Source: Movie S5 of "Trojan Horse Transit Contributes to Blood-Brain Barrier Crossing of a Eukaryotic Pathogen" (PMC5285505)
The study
The authors use cultured layers of human brain endothelial cells (hCMEC/D3) as a model blood-brain barrier, add the fungal pathogen C. neoformans either free or inside human phagocytes, and examine how fungi, phagocytes and endothelial cells interact.

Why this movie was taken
It is one of the live-cell recordings of loaded phagocytes (apparently the human monocytic line THP-1; the caption says only "loaded macrophage") placed on an endothelial layer grown on a soft, collagen-coated polyacrylamide gel. Grey: transmitted light (DIC), showing all cells; the endothelial cells carry no fluorescent label. Green: DFFDA dye in the phagocytes. Red: fungi, most likely wild-type KN99α expressing mCherry; red over green can look yellow. Single merged panel. Yellow arrows mark the fungi of interest; magenta arrows mark extracellular fungi as a reference. Images were taken about every minute; the printed clock (read as h:min:s) runs from 00:00:00 to 03:59:24. No scale given.

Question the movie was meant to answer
Where are the fungi relative to the phagocytes and endothelial cells over time, and does this change?

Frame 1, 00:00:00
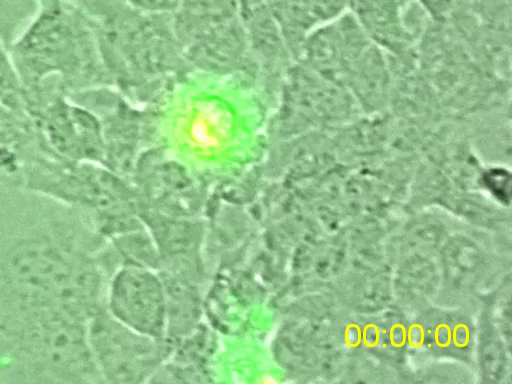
A layer of human brain endothelial cells stands in here for the blood-brain barrier. In vivo, such cells seal their borders with tight junctions and limit transcytosis, so a fungus must pass through a cell, between cells, or inside a migrating phagocyte (the "Trojan horse" route). *Cryptococcus* suits the last route because, in other work, it survives in phagolysosomes and can leave its host by lysis, by non-lytic expulsion, or by transfer to another cell. The movie asks whether the fungi stay with their phagocyte, escape, or pass to the endothelium.

At the start, the endothelial cells form a largely continuous sheet, with thin borders and granular cytoplasm. One rounded phagocyte with a ruffled edge sits on or in this layer. It holds DFFDA strongly, which suggests an intact membrane, and mCherry signal overlaps its centre, as expected if it has engulfed one or more fungi. A second phagocyte, partly out of view, also carries some fungal signal, and beside it lie DFFDA-positive lobes, either its own extensions or part of another cell. A single merged view cannot establish depth, so internalization is likely rather than proven, and no transfer or crossing is yet visible.

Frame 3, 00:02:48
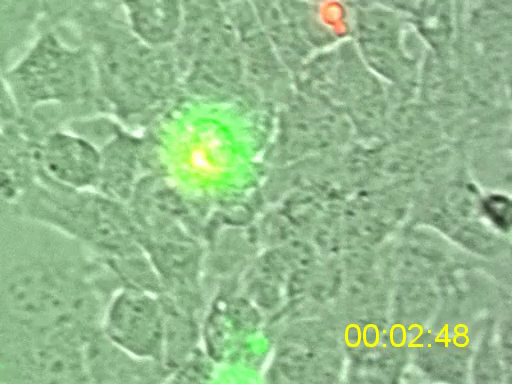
A free *Cryptococcus* cell has joined the scene, probably by settling from the medium. Yeasts cannot swim, so gravity and fluid motion must move it. Its mCherry signal is a faint haze at 00:01:24. By 00:02:48 a sharp yeast lies over the endothelial sheet, roughly one and a half phagocyte widths away, most likely the same cell sinking into focus. It carries a smaller attached cell, probably a bud, which suggests it is dividing. No DFFDA surrounds it, so it is outside any labelled phagocyte, and it did not come from the one in full view. It may be only resting on the endothelium, since this view does not show binding or uptake.

The rounded phagocyte keeps its ruffled edge, its DFFDA and its central mCherry signal, and barely moves relative to its endothelial neighbours, so there is no sign of lysis, expulsion or transfer. The second phagocyte's fungal signal has left view only because the whole field shifted.

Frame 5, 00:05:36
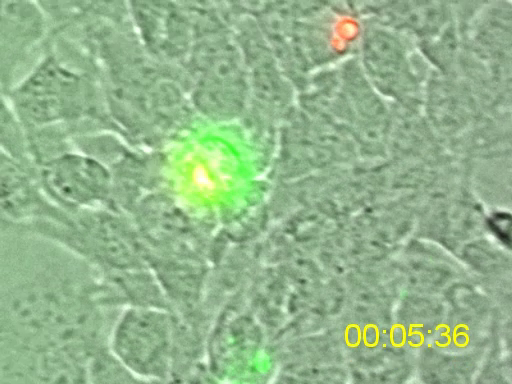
The free yeast is pivoting where it settled, so it is probably held only loosely on the endothelium. Its smaller partner swings from one side of the larger cell to the other, about 50°, while the pair keeps its place beside the same endothelial border. *Cryptococcus* has no motility of its own, so the turn most likely comes from fluid movement, or from an endothelial surface shifting beneath it. The two cells turn as a unit, which supports the bud interpretation, although two adhering yeasts would look the same. No endothelial membrane visibly closes around them.

The loaded phagocyte keeps its DFFDA, ruffled edge and position among its neighbours, and its mCherry signal stays off-centre inside it, with only slight rearrangement. Its cargo therefore shows no sign of release or transfer. A tiny DFFDA-positive speck appears over the endothelium and changes place, perhaps a drifting phagocyte fragment; it carries no visible mCherry, so it is not evidence of fungal transfer.

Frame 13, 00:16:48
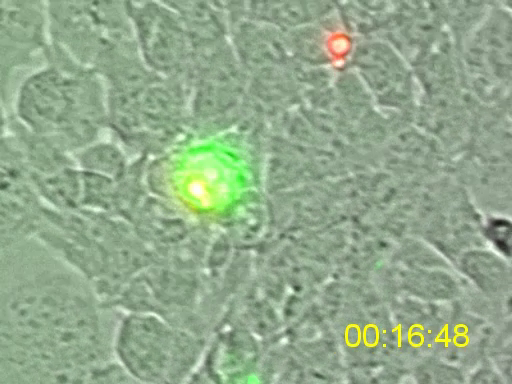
The loaded phagocyte is drawing in its edge, probably by retracting ruffles and contracting its cortex. From about 00:09:48 its DFFDA-positive body gradually becomes smaller and more sharply outlined, and the bright contact on its side flattens into a straight endothelial border by 00:16:48. Weaker adhesion or settling deeper into the layer could look similar, and part of the sharpening may be a change of focus. DFFDA stays strong, arguing against lysis. The mCherry-positive cargo now lies nearer the edge of the shrunken body but still overlaps it, so this is repositioning, not release.

The free yeast pair swings back and forth until about 00:11:12, then keeps nearly one orientation from 00:12:36. It may have gained a second contact, perhaps through its capsule, though slower fluid motion would also explain this. It shows no clear uptake. Nearby endothelial borders bend and rearrange, so the layer is still remodelling without an obvious gap opening beside the phagocyte.

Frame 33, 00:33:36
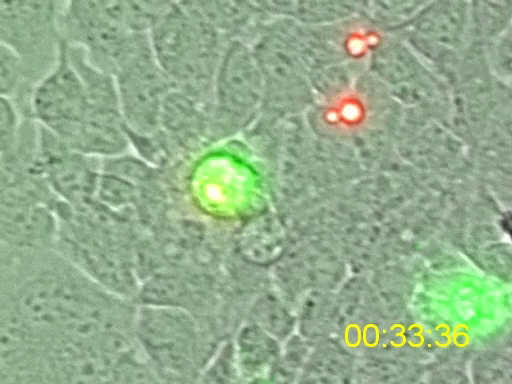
The loaded phagocyte goes on rounding up while holding its cargo. Its DFFDA-positive body becomes a smooth disc with a sharper edge, with little ruffling left. The outlines at 00:22:24 place the mCherry-positive cargo, a large lobe with a smaller one, probably a budded yeast, within the cell edge, and it remains there. A granular, DFFDA-negative bulge becomes distinct beside the phagocyte by 00:23:48. It could be an endothelial bleb or a dye-poor protrusion; it contains no visible mCherry, so it does not show transfer.

A second free yeast with a probable bud arrives between 00:23:48 and 00:29:24. The phagocyte still has its cargo, so settling from the medium fits better than expulsion. The first pair swings its bud roughly a quarter turn in the same interval, which weakens my earlier suggestion of a second contact. By 00:33:36 another DFFDA-positive phagocyte has arrived over the endothelium, still diffuse, probably settling from above or crawling in. It shows no clear fungal signal.

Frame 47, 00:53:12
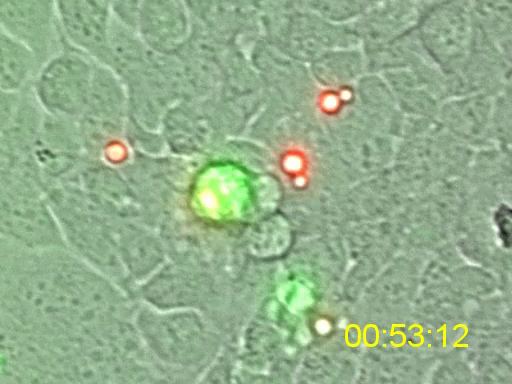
The free fungi and newly arrived phagocytes are sliding over the endothelium without firm adhesion, while the first loaded phagocyte holds its place. Both yeast pairs keep pivoting and drift the same way as a newly arrived single yeast, so shared fluid movement or a slope explains this better than attraction, although the second, larger pair roughly halves its distance to the phagocyte. The diffuse DFFDA-positive phagocyte crosses about two cell widths in under three minutes and then leaves, so it was probably floating, not settling or crawling as I suggested.

The loaded phagocyte keeps its DFFDA and mCherry-positive cargo. Beside it, the granular bulge becomes a sharp sphere, and a second forms by 00:49:00. Ordinary blebs retract within one or two minutes (PMC4632591), so domes this persistent are either blebs that fail to retract or small endothelial cells rounding up. Their weak DFFDA argues against open continuity with the phagocyte, and neither contains visible fungus.

By 00:49:00 another, lobed phagocyte arrives with a yeast at its margin. The yeast changes sides but stays with it, so it may be attached or engulfed; expulsion is not shown.

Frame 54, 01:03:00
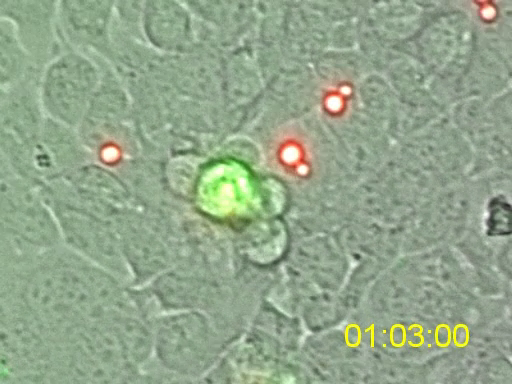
The endothelium around the loaded phagocyte is probably under growing local stress, as the rounded protrusions now nearly surround it. A lobe on its far side becomes distinct from about 00:56:00, and an arc between this and the older pair fills out into another dome. Their weak DFFDA and their shifting granules fit cytoplasm-filled bodies from the endothelium beneath or beside the phagocyte. They could be blebs, pushed out where membrane detaches from cortical actin, or whole cells rounding up: the oldest has lasted about 40 minutes, far longer than a bleb that expands and retracts. Dye-poor phagocyte blebs or an endothelial rim rising around it are also possible. No gap opens nearby.

The phagocyte keeps its DFFDA. Its mCherry signal moves from near the edge toward the centre and looks weaker and broken up, probably because the cargo turned or left focus; no fungus appears in the blebs.

The lobed phagocyte's yeast switches sides twice by 00:56:00 yet stays beside it, consistent with attachment to a rolling cell, before both leave. Another fungus-bearing phagocyte also passes through. The free yeasts largely hold position, so the earlier shared drift has slowed.

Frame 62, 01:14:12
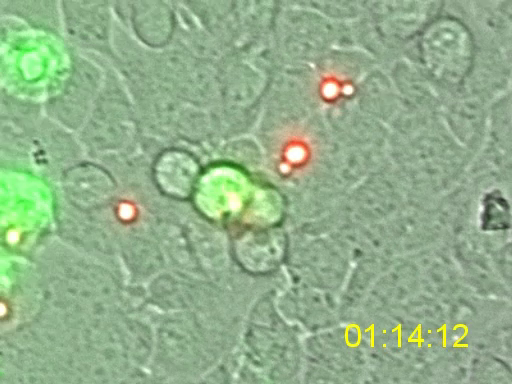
The phagocyte and one neighbouring dome may be becoming continuous. From about 01:05:48 this dome, on the side nearest the second, larger yeast pair, gains DFFDA, and by 01:14:12 it is clearly labelled, though dimmer than the body. Its dye now stands well above that at the same distance elsewhere around the phagocyte, so a symmetric glow from the bright body cannot explain it, and the far-side dome does not share the gain. Phagocyte cytoplasm probably enters it as a bleb or lobe, although the phagocyte could simply be sliding over or under it. My earlier case against open continuity therefore no longer holds for this dome. The mCherry-positive cargo shifts toward their junction, with a blurred part near the lower dome, but overlap alone does not show transfer.

The far-side dome rounds into a sharp, DFFDA-poor sphere. Oval outlines also sharpen in the endothelium away from the phagocyte, so any stress may be more widespread than I suggested, though focus may contribute.

The single yeast slips several diameters between 01:04:24 and 01:07:12, then nearly stops, consistent with weak, intermittent adhesion. More phagocytes arrive, at least one with overlapping fungal signal.

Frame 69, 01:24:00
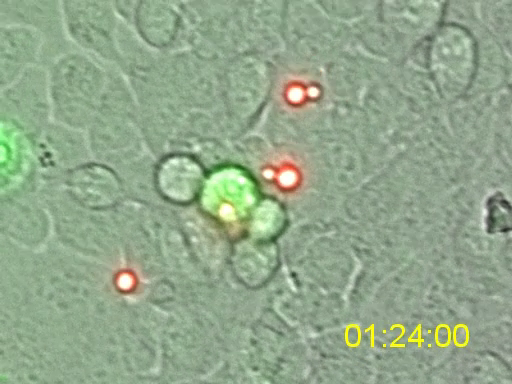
The dome that seemed to be joining the phagocyte now looks partly separate from it. From about 01:18:24 a crease forms between them, and by 01:24:00 the dome is a smaller, sharper sphere. It has lost roughly a quarter of its DFFDA, while the body has dimmed only slightly, yet it stays well above the level at the same distance elsewhere around the phagocyte. The phagocyte probably drew back part of an overlapping lobe, or a bleb is narrowing at its neck, and some dye-bearing cytoplasm seems to remain in, over or under the dome.

The mCherry-positive cargo moves to the phagocyte's lower margin. Its sharp part still overlaps DFFDA, but a blurred part lies where the body meets the domes and seems to extend just beyond the edge. It could be a second yeast or bud at another depth, perhaps within the endothelium; neither expulsion nor transfer is established.

The second, larger free pair swings its bud toward the phagocyte and comes close to its edge, without visible engulfment, while the first pair stays farther away. The single yeast slips quickly until about 01:17:00, then slows, again suggesting weak, intermittent adhesion. The fungus-bearing phagocytes leave view.

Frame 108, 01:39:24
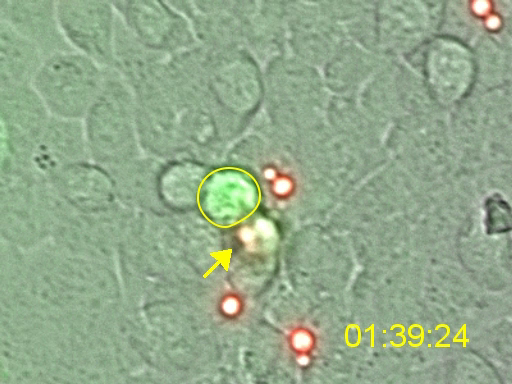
The fungal cargo is leaving the rounded body of the loaded phagocyte, which stays intact. At 01:32:24 the mCherry signal sits at the phagocyte's lower margin. It straddles the edge by 01:35:12, lies outside by 01:36:36, and by 01:39:24 overlaps the neighbouring domes. The phagocyte stays round, and its DFFDA declines smoothly with no step as the fungus leaves, which argues against lysis. A non-lytic exit fits, in which the phagosome fuses with the plasma membrane (PMC2920849).

The destination is less certain. If the domes are endothelial, as I suspect, this could be direct transfer; between macrophages, transfer is expulsion followed by uptake in a touching neighbour (PMC9302974). However, the nearer dome still carries DFFDA and the lower one gains a little from about 01:28:12, so the fungus may have entered a thin phagocyte lobe. Expulsion onto or beneath the endothelium would look similar. The nearer dome's brightening from about 01:31:00 is in transmitted light, without added dye, so it reports a change of shape or height.

The free pairs trade places. The second slides away from the phagocyte after 01:26:48, while the first slides in and pivots there from 01:28:12 without uptake. The single yeast slips toward the domes, fastest between 01:32:24 and 01:33:48, yet stays separate, so it is not the released cargo.

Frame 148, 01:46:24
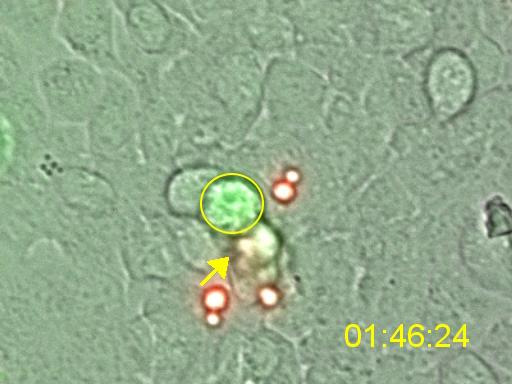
The exit from the phagocyte's rounded body now looks complete. Its lower margin, still pointed toward the cargo at 01:39:24, rounds off by 01:43:36, probably as cortical tension restores a sphere after the membrane reseals. DFFDA barely changes, further supporting non-lytic exit, and the mCherry signal does not return.

The cargo stays within the neighbouring domes, but its compact spot blurs from 01:40:48 and haze spreads toward the lower dome. It has probably moved deeper or turned, since a walled yeast would not spread out like this. This fits transfer into an endothelial cell, but a yeast beneath or between cells would also blur. Both domes beside it keep a low, steady DFFDA signal that is absent at the same distance elsewhere around the phagocyte, so some phagocyte cytoplasm probably still extends there, and it might enclose the fungus.

The free fungi remain separate. The single yeast moves around the lower dome, and the second pair slips to its other side between 01:43:36 and 01:45:00. They move in opposite directions, so uniform flow cannot explain both; local currents or the dome's surface may deflect them. The first pair swings its bud without uptake.

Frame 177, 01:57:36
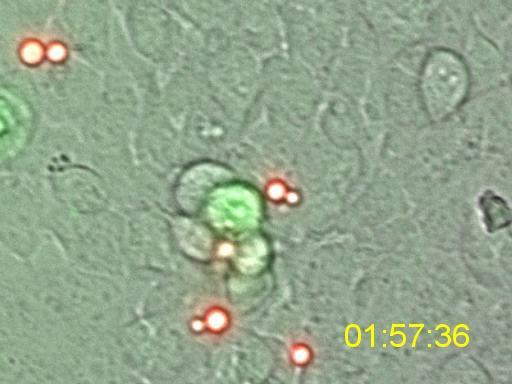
The released fungus has stayed outside the phagocyte's rounded body, but where it has lodged is now less certain. Its blurred mCherry signal gathers into a compact spot from 01:47:48, pressed against the side of the nearer dome. By 01:57:36 it is a sharp, round body in the cleft where the phagocyte, that dome and a newly distinct dome on the other side meet. Refocusing supports an intact yeast that had changed depth. My reading that it lay within the domes now looks too firm: it could be inside an endothelial cell whose protrusions surround it, wedged between cells, or held by the dim, DFFDA-bearing layer that still overlies or underlies the two older domes.

The phagocyte remains round and DFFDA-positive, consistent with membrane integrity after expulsion. The extra dome, first discernible around 01:49:12, carries little dye, which suggests continuing blebbing or rounding, probably in stressed endothelium.

The single free yeast slips away from the domes after 01:50:36, while both older pairs mainly pivot, so none has visibly been captured. Another pair has arrived, probably by settling or drifting.

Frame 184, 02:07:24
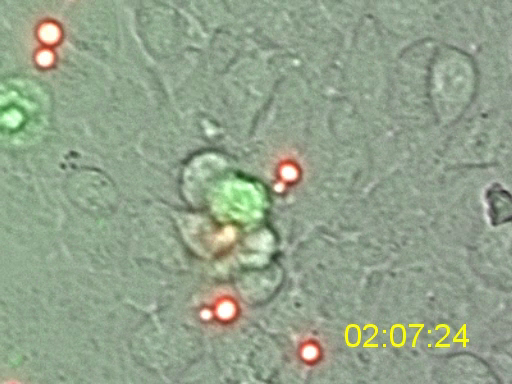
The released fungus has probably lodged in, or under, the cell that forms the dome on the far side of the cleft. A second, smaller mCherry-positive lobe appears beside the main spot by 02:00:24, which recalls the budded cargo seen at 00:22:24 and suggests that mother and bud left the phagocyte together. By 02:03:12 both lobes lie along the inside of this dome's rim, and mCherry haze spreads over its interior. If the dome is endothelial, this favours uptake or transfer over simple wedging between cells, but overlap in depth could look the same. By 02:07:24 the cargo blurs and touches the phagocyte's lower margin, without clearly re-entering.

The two domes on the near side of the cleft lose most of their DFFDA together between 01:57:36 and 02:03:12, while the body hardly dims. A thin phagocyte lobe has probably been withdrawn from them just as the fungus shifts to the other side; leakage or bleb detachment is possible, and focus may contribute. With that dye gone, a phagocyte lobe around the fungus becomes less likely. The phagocyte's edge roughens, perhaps as small ruffles return. The free pairs only pivot.

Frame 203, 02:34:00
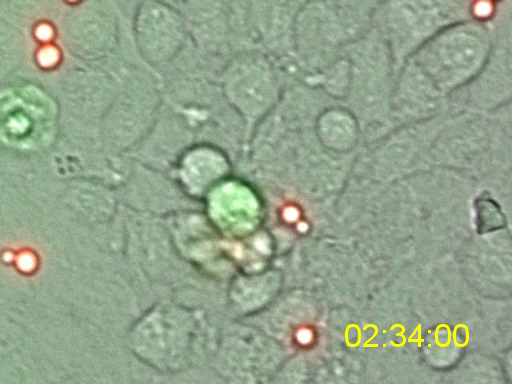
The released fungus stays lodged in the cell cluster outside its former host, but its compartment is harder to name. Its mCherry signal leaves the far-side dome's rim and settles at the cluster's centre, sharpening at 02:20:00–02:25:36 and blurring again by 02:34:00, as an intact yeast would if it moved in depth. My preference for the far-side cell now looks too firm; an endothelial cell may hold it, or it may lie between cells. No bud is clearly resolved.

The phagocyte becomes smooth and round again and keeps its DFFDA, so the earlier roughening did not lead to spreading or lysis. The dome opposite the cargo contracts into a sharp sphere, while the small one beside the cargo divides into several lobes, consistent with continuing blebbing. Rounded outlines also emerge in the surrounding endothelium, suggesting wider stress, though focus may contribute.

The second free pair slips quickly away between 02:15:48 and 02:20:00, again suggesting weak adhesion; the first pair remains beside the phagocyte, uningested.

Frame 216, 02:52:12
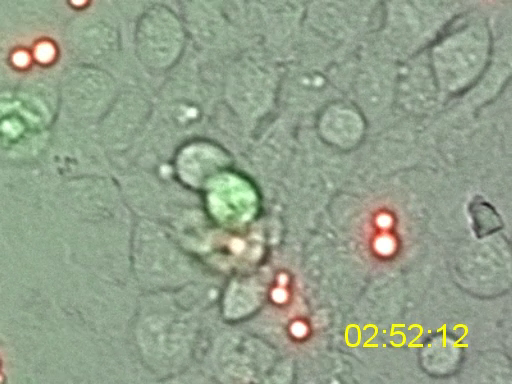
The released fungus stays in the cell cluster outside its former host, and the blebbed cell around it is probably reorganizing. The bright, separate lobes beside the cargo flatten into a granular body, and by 02:52:12 the mCherry signal tightens into a compact spot within its outline. If this body is endothelial, that favours uptake by or transfer to one cell, but a yeast lying above or below it would look the same. The phagocyte remains round and DFFDA-positive, so it still shows no lysis or re-uptake.

The first free pair finally loses its place beside the phagocyte. It slips past the cluster by 02:36:48, then moves on intermittently toward the single yeast, still pivoting. Its long stay therefore reflected weak contact, not capture.

The endothelial cell below the cluster gains a sharper, tapered edge from about 02:42:24, probably by contracting, and a small bleb becomes distinct on the opposite dome. Another yeast pair drifts in by 02:49:24.

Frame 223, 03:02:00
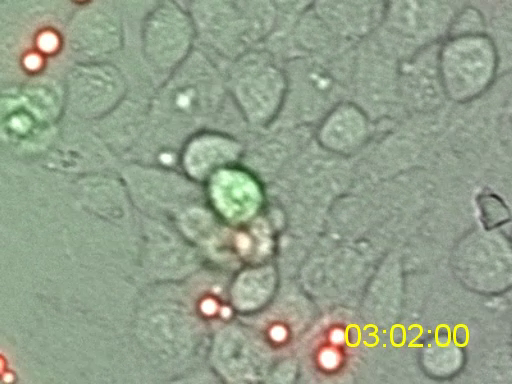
More endothelial cells are probably contracting and losing some of their spread attachment, so stress no longer looks confined to the blebbed cluster. The tapered cell below it draws in its pointed end from 02:55:00 and becomes a smooth ovoid by 03:02:00. A distant cell at the upper edge of the layer loses its angular extensions over the same interval. Actomyosin contraction with weakening adhesion would explain both; these shape changes go beyond refocusing, although sharper outlines elsewhere may not. Mitotic rounding is possible for a single cell, but no chromosomes or division are visible.

The released fungus stays in the cluster, its mCherry spot slightly blurred, while a rounded lobe becomes distinct on the near side by 03:02:00. The former host remains round and DFFDA-positive, without re-uptake.

The first free pair slips around the contracting cell's tip, mostly between 02:53:36 and 02:56:24, then pivots there. The newest pair slides most rapidly between 02:56:24 and 02:59:12, ending near the single yeast. Neither is captured, again consistent with weak adhesion.

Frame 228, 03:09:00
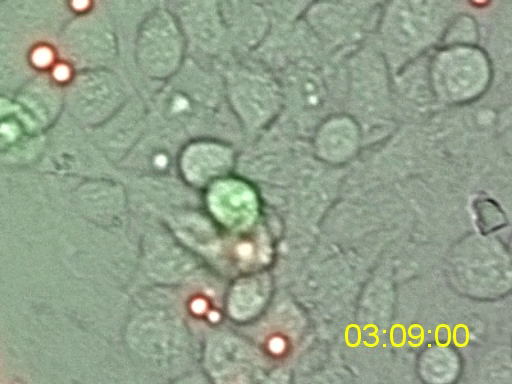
The cell body around the released fungus is probably respreading, so it appears to be alive and rebuilding its attachment rather than only blebbing. The rounded lobe on its near side starts to flatten by 03:03:24, becomes pointed by 03:04:48, and extends as a tapered wedge away from the cluster by 03:09:00. Actin-driven protrusion with new adhesion would explain this, and an anchored, DFFDA-poor extension fits an endothelial cell better than a phagocyte bleb. The mCherry spot sharpens where this wedge meets the granular body, which modestly favours one endothelial cell holding the yeast, though depth remains unresolved. The former host stays round and DFFDA-positive, with no re-uptake.

Elsewhere, two endothelial cells become smoother and rounder, consistent with continuing contraction, so recovery is local at best. The newest yeast pair disappears from its place within 84 seconds, and a distant pair swings about a quarter turn before 03:04:48, again showing how weakly the free fungi are held.

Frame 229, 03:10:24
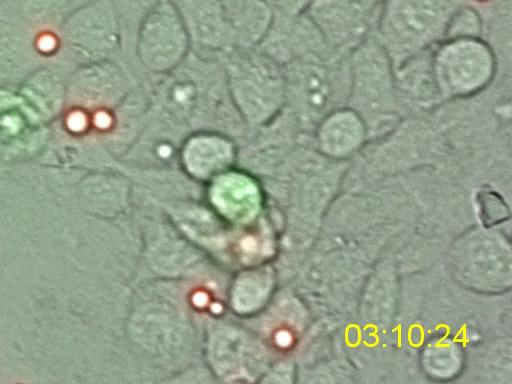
The distant yeast pair abruptly loses its hold and slides more than a phagocyte diameter across the endothelium in 84 seconds, turning about 45° but keeping its spacing. The two cells are therefore probably still joined as mother and bud, or stuck together through their capsules. A single yeast now sits near the pair's old place, most likely the one previously at the edge of view. If so, it slid sideways in the opposite direction, so local currents or uneven surface contacts explain the motion better than one uniform flow or attraction to the phagocyte. The first free pair barely moves, which again points to patchy, intermittent adhesion.

The cluster itself hardly changes. The tapered wedge keeps its length and place, which modestly supports an adherent extension over a transient bleb. The mCherry spot stays at its base, slightly softer, and the former host remains round and DFFDA-positive, so no further transfer or re-uptake is visible.

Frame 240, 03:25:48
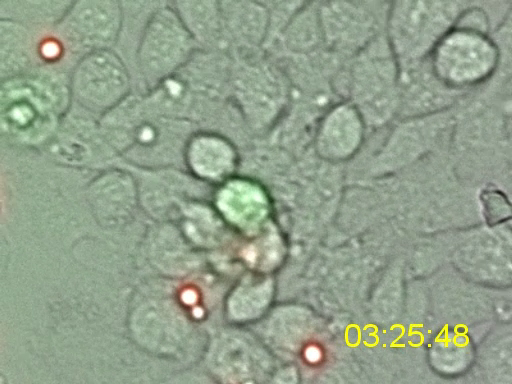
The cell beside the released fungus is probably losing its extension again, so my inference of sustained respreading at 03:09:00 looks too firm. The tapered wedge shortens and blunts from about 03:16:00, and by 03:25:48 it is rounded lobes close to the cluster. Contraction after a weak adhesion let go would explain this, as would renewed blebbing. The body on the far side becomes a smoother dome, and the mCherry spot, now smaller and irregular, lies at its near edge with haze toward the lobes. The fungus may have turned or changed depth; which cell holds it, if any, is again open. The former host stays round and DFFDA-positive, without re-uptake.

Two other rounded endothelial cells regain a point, one by 03:18:48 and the ovoid below the cluster by 03:23:00, so their contraction is partly reversible and they are probably alive.

The distant pair leaves its place by 03:13:12, the single yeast slips slowly away from the cluster, and the first pair pivots, all uncaptured.

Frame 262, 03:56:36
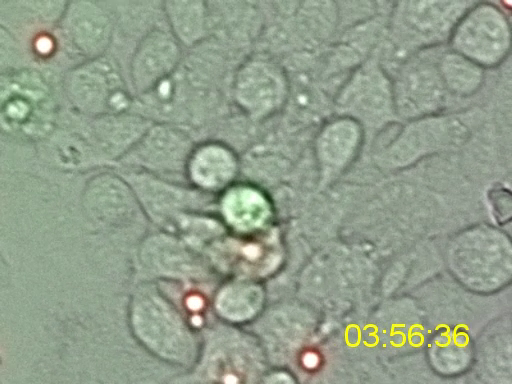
The released fungus stays lodged outside its former host, and the cell around it is probably respreading again. Its mCherry signal gathers into a compact spot by 03:31:24 with little net movement, then by 03:56:36 lies within a granular body where the far dome and near-side lobes now look more continuous. Beside it, the rounded lobe next to the phagocyte flattens into a tapered sheet by 03:51:00. This again favours one endothelial cell holding the yeast, but overlap in depth remains possible. The former host keeps its DFFDA and rounds further, without re-uptake.

The cell below the cluster loses its regained point between 03:41:12 and 03:46:48, so its recovery was brief. A distant cell draws out a tapered tail, while others round up with sharper outlines. The layer is probably cycling between contraction and reattachment, with focus contributing in places.

The first free pair swings its bud out and back beside an endothelial cell without uptake. Another fungus becomes visible over endothelium at the edge of view, its compartment unknown.

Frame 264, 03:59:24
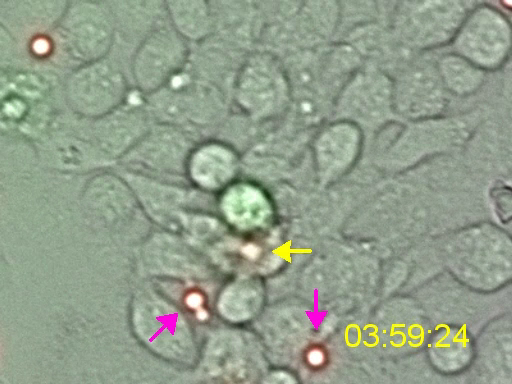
The released fungus ends the recording about where it has sat since 03:31:24, inside the outline of the DFFDA-poor granular body beside its former host. Its mCherry spot stays compact, while the far rim of that body flattens and loses sharpness, perhaps as the cell goes on respreading. The former host is still round and DFFDA-positive more than two hours after release. Its dye has faded to about a quarter of its level at 01:03:00, but smoothly and without a step at release, as bleaching would produce.

The authors' arrows contrast this fungus with extracellular yeasts. The first pair shifts briefly and swings its bud about 30° toward the cell below the cluster, as a loosely held yeast would, while the lodged one does not.

The fungus at the edge of view is gone by 03:58:00, leaving only faint haze, so it probably slid away or changed depth.

Overall, the movie supports non-lytic exit followed by probable transfer to an endothelial cell. A dim phagocyte lobe beside the exit site may have held the fungus for the first 20 minutes, but its dye was gone by about 02:03:12 and the fungus did not go back with it. Without an endothelial label or depth, the movie cannot exclude lodging between cells, and it shows no crossing of the layer.

